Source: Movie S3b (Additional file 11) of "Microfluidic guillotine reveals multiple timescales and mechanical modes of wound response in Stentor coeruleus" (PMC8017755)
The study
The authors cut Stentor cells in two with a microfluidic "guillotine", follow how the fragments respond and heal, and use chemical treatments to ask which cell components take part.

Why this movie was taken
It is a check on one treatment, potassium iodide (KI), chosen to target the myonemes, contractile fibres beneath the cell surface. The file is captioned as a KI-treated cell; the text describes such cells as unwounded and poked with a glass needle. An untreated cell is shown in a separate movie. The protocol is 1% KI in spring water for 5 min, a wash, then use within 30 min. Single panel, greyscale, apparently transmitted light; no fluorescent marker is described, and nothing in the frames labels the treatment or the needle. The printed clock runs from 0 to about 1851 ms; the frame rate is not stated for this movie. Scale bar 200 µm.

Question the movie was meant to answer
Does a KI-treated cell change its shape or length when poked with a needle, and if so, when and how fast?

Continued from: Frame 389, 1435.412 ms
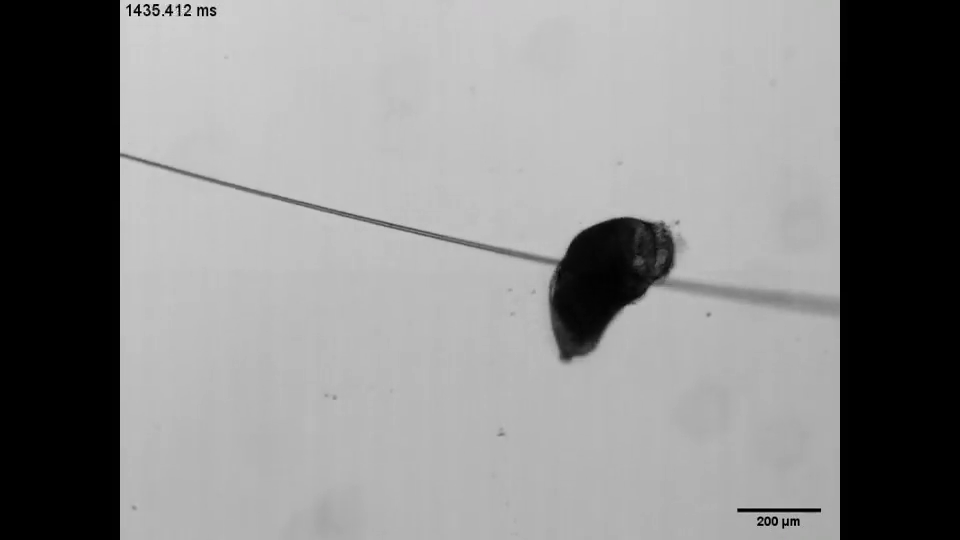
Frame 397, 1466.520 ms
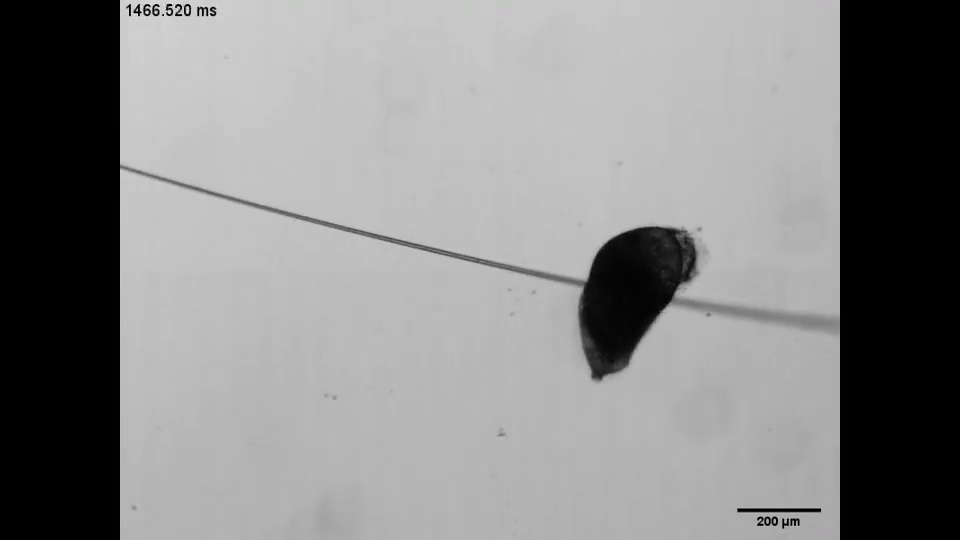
The KI-treated cell stays fully extended while being carried further, so its myonemes show no contraction during another 31 ms, about three times what an untreated Stentor needs. Its longest extent holds near 405 to 415 µm, within the baseline range.

The posterior tip travels about 90 µm and the anterior about 60 µm, with only a slight turn. For the first 15 to 20 ms the shaft's sideways sweep and the cell's motion across it coincide, then both fade. The cell keeps moving along the shaft at about 2 mm/s, fast for Stentor swimming. Lengthwise sliding of the needle or water still moving could therefore be carrying it, perhaps with help from cilia.

The concave flank gradually straightens without loss of length, while the pale mouth-side area is covered by dark cytoplasm and the ciliated anterior rim stands out. This again suggests passive roll or unbending. A myoneme block remains likeliest, but failed sensing would look the same.

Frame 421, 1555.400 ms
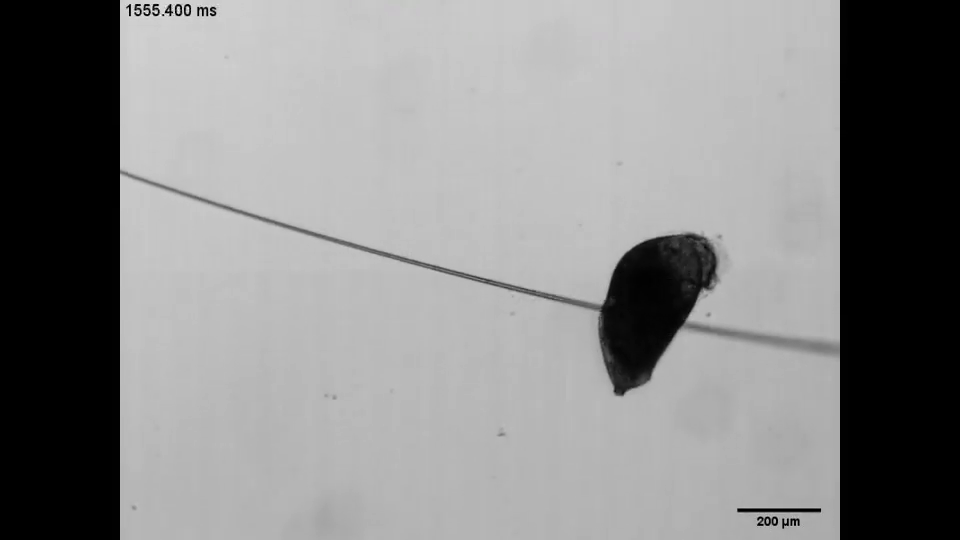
The KI-treated cell stays fully extended through another 89 ms of shared movement with the needle, so no myoneme contraction fires. Its longest extent holds near 415 to 430 µm, at or slightly above baseline, and its taper and small posterior knob, probably the holdfast, persist.

Until about 1511 ms the shaft sweeps toward the cell's posterior and the whole body goes with it, its tip travelling some 55 to 60 µm. The shaft then backs off slightly and the cell nearly stops, before drifting about 20 µm toward its mouth side in the last 31 ms. That drift, near 0.6 mm/s, could be ciliary swimming, because the sideways sweep no longer matches it; lengthwise needle motion remains possible.

The convex flank shows a shallow notch where the shaft crosses it, perhaps local indentation, though overlap could mimic this. If real, it makes a missed touch less likely. A myoneme block remains the favoured reading, but failed sensing or adaptation would also leave the cell long.

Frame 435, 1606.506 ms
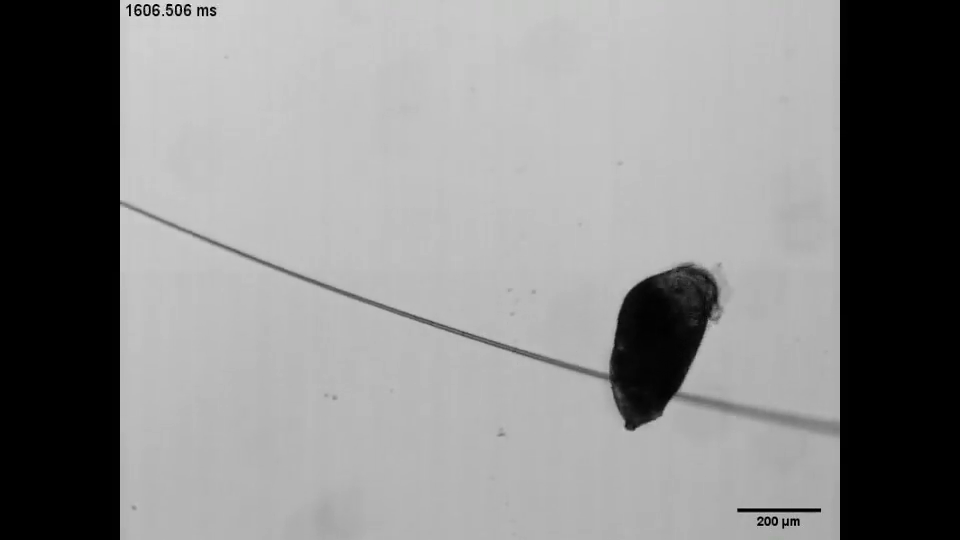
The KI-treated cell is towed again without contracting: its longest extent stays near 430 µm, and both the taper and the posterior knob, probably the holdfast, persist. It creeps only about 10 µm until 1580 ms, then follows an accelerating sweep of the shaft. The cell lags at first and approaches the shaft's pace by the end, its posterior reaching roughly 3 to 4 mm/s, too fast for ordinary swimming.

The shaft travels nearly twice as far as the cell, so its crossing shifts from mid-body toward the posterior. That fits sliding contact or dragged water, not a firm grip. The slight turn and darkening frontal field again suggest passive roll.

The notch I read as possible needle indentation stays beside a pale spot on the cell as the shaft moves away, so it is more likely a surface feature or a lingering dent, and weaker evidence of touch. Lasting length under repeated loading still favours a myoneme block, with failed sensing or adaptation unresolved.

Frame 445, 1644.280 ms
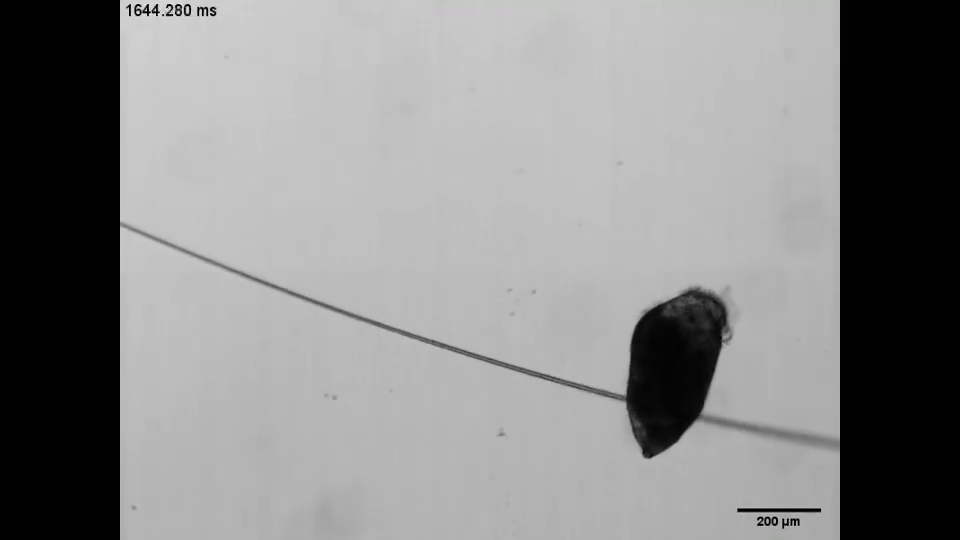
The KI-treated cell is towed again and then released into a slow drift, with no myoneme contraction: its longest extent stays near 420 µm over 38 ms, several times what an untreated Stentor needs to contract. Until about 1624 ms the posterior keeps moving at 3 to 4 mm/s with the shaft, then slows as the sweep stops. Across the shaft, cell and needle now travel similar distances, about 50 µm, so coupling is tighter than during the earlier lag, though close contact and dragged water both remain possible.

The cell then drifts mainly along the shaft, toward its mouth side, at about 1 mm/s. This is largely sideways to its own axis, so lengthwise needle motion or residual local flow is at least as plausible as ciliary swimming. The shaft beside the convex flank sharpens, suggesting it has slid or changed depth.

A turn of 4 to 5° and a paler frontal field suggest slight passive roll. A myoneme block remains favoured, with failed sensing or adaptation unresolved.

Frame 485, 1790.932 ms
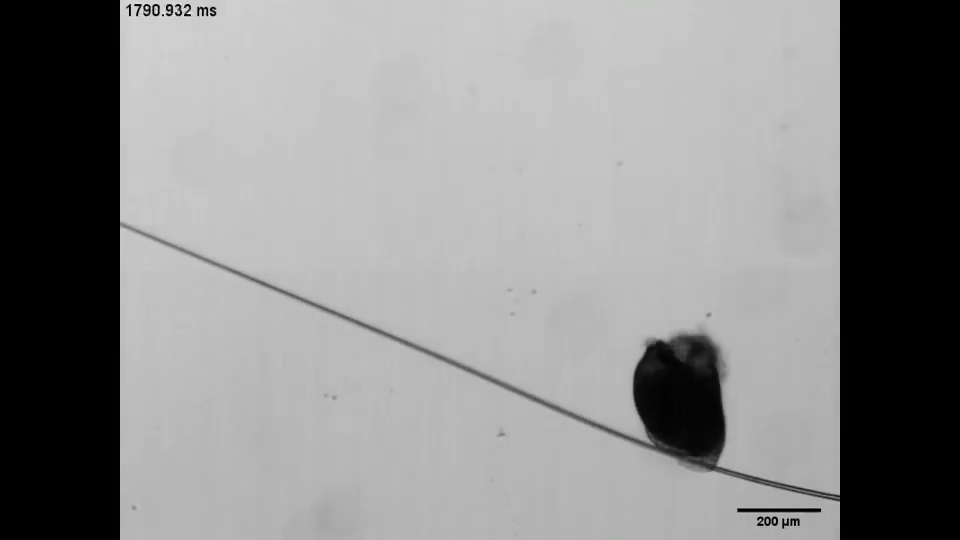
The KI-treated cell is probably rolling and then tilting against the needle, not contracting. Within 24 ms its long axis turns upright, its pointed posterior becomes a broad, translucent lobe and the pale frontal field comes into view, yet it stays about 430 µm long. The shaft crosses this lobe in sharp focus, so close contact is likelier; the lobe could be a newly presented face or pigment-rich cytoplasm displaced by pressure.

Length slips only to about 410 µm by 1744 ms, then falls to about 340 µm in 47 ms. The anterior draws back some 80 to 90 µm while the posterior tip stays beside the shaft. The anterior also blurs and the body does not widen, so its projected area shrinks by about 17%, favouring foreshortening as it swings out of the focal plane.

However, slow, partial shortening by incompletely blocked myonemes is possible again. The loss, about 16%, is no smaller than the 12% or so shown by the untreated companion cell, but it takes about three times as long. That cell also broadened by about 10% and lost only about 5% of its area. Rapid regain of length would favour tilt; lasting stubbiness with a sharp anterior would favour contraction.

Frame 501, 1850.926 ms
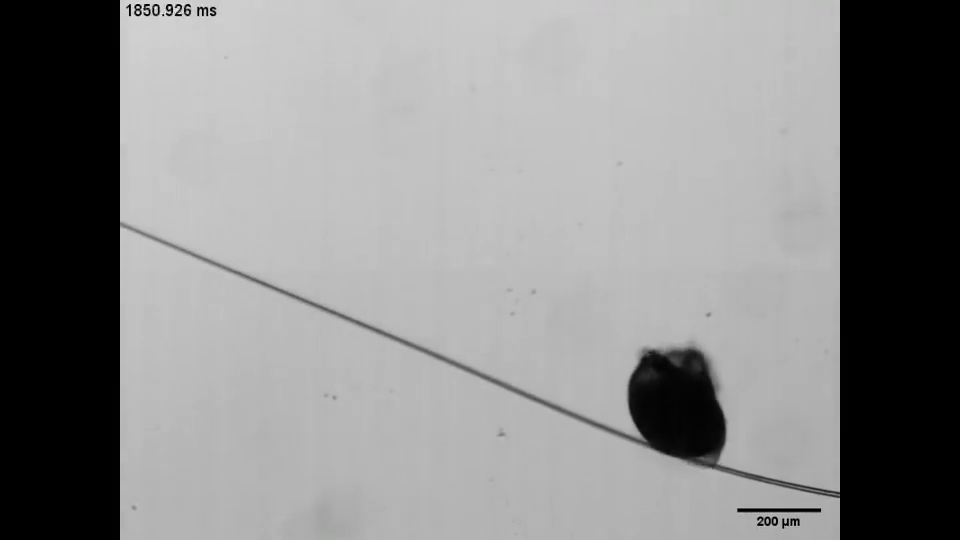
The KI-treated cell ends the movie stubby, but it gets there too slowly for a normal myoneme twitch. Its length along the body falls from about 335 to roughly 300 µm over 60 ms, fastest in the first 20 to 30 ms. The anterior draws back some 25 to 30 µm, the posterior stays beside the nearly still shaft, and the body widens by no more than about 10 µm. Dark cytoplasm covers more of the translucent posterior lobe, which suggests further tilt or roll, or pigment granules shifting inside it.

The rapid regain of length that would have favoured tilt does not come. The anterior's left shoulder is fairly crisp while the mouth side stays blurred, so slow, partial shortening by incompletely blocked myonemes is not excluded. The shrinking outline without matching widening makes foreshortening likelier, because the untreated companion cell widens as it shortens. The recording ends before the two separate.

Overall, the cell shows no clear fast contraction despite probable repeated contact, although the length lost near 570 to 600 ms was as quick and as large as the untreated cell's response. Its lack of widening and the later return to full length point to tilt. That fits a KI block of myonemes, but failed sensing would look the same.

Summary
Stentor has two lengthwise fibre systems beneath its surface: contractile myonemes built of centrin-like calcium-binding proteins, and microtubule bundles (PMC8511388). In untreated cells, touch triggers calcium entry and the myonemes shorten the cell within about ten milliseconds; the microtubule bundles re-extend it over many seconds. KI is meant to disable the first step.

This cell starts tapered, bent and about 405 µm long, and keeps that shape to 473 ms as the needle approaches. From about 500 ms it moves jerkily with the shaft, so contact is probable. At 569–600 ms it turns, blunts and falls from about 425 to 365 µm without widening. It stays bent at 360–375 µm to about 869 ms, then measures about 340–355 µm until about 1080 ms. It regains its taper within 20 ms, and its full length in steps, reaching about 405 µm by 1435 ms. That is much too fast for microtubule re-extension, so roll, tilt and passive bending probably explain most earlier shortening. Towed at several millimetres per second, it remains about 405–430 µm long to 1644 ms. From 1744 ms it shortens in projection from 410 to about 300–325 µm, without recovering before the movie ends.

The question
Partly answered. The cell changes its outline repeatedly, but I saw no clear fast contraction. The untreated companion cell sets the standard: it loses about 12% of its length (455 to 400 µm), mostly within 15 ms, widens by about 10%, and had not re-extended when its movie ended. The closest match here is 569–600 ms, when the cell loses about 15% in some 30 ms, most of it in the first 15 to 20 ms. However, it narrows slightly instead of widening, and later regains full length, so roll or tilt is favoured and partial contraction is not excluded. The strongest evidence for a block is 1435–1644 ms, when it stays long through repeated displacement (1466 ms shows this). The jump near 1004 ms occurs within one ordinary clock step and settles over the next frames, as a needle snapping free would, although a cut made before the clock was printed remains possible. The final shortening takes about 107 ms, roughly sevenfold slower than the untreated contraction and again without comparable widening. Contact is never proven, so a myoneme block is favoured, but failed sensing would look the same.

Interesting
1. The cell shortens late (1744–1851 ms) without regaining length. Incompletely blocked myonemes could contract slowly, but its projected area falls by about a quarter while its width hardly changes, and its anterior blurs, which favours tilt. Confidence in contraction is low. Two-view high-speed imaging across KI doses, with recording for another minute, would separate them.

2. The cell drifts at about 0.6–1 mm/s when the needle's sideways sweep does not match it (before 1391 ms, and 1524–1555 ms). Cilia may still propel it after KI; in a companion movie of an unwounded KI-treated cell the oral cilia beat at roughly 25 Hz, so they can survive the treatment. Confidence that cilia drive this drift is low to moderate, because the needle may slide lengthwise. Tracking untouched KI-treated cells and imaging ciliary beat with tracer beads would test this.

3. The posterior becomes a translucent lobe beside the shaft after 1644 ms, and dark cytoplasm later covers much of it. Pressure may push pigment granules aside in a softened cortex, or a paler face may roll into view. Confidence is low. Calibrated indentation of immobilised treated and untreated cells, with granule tracking, would decide.

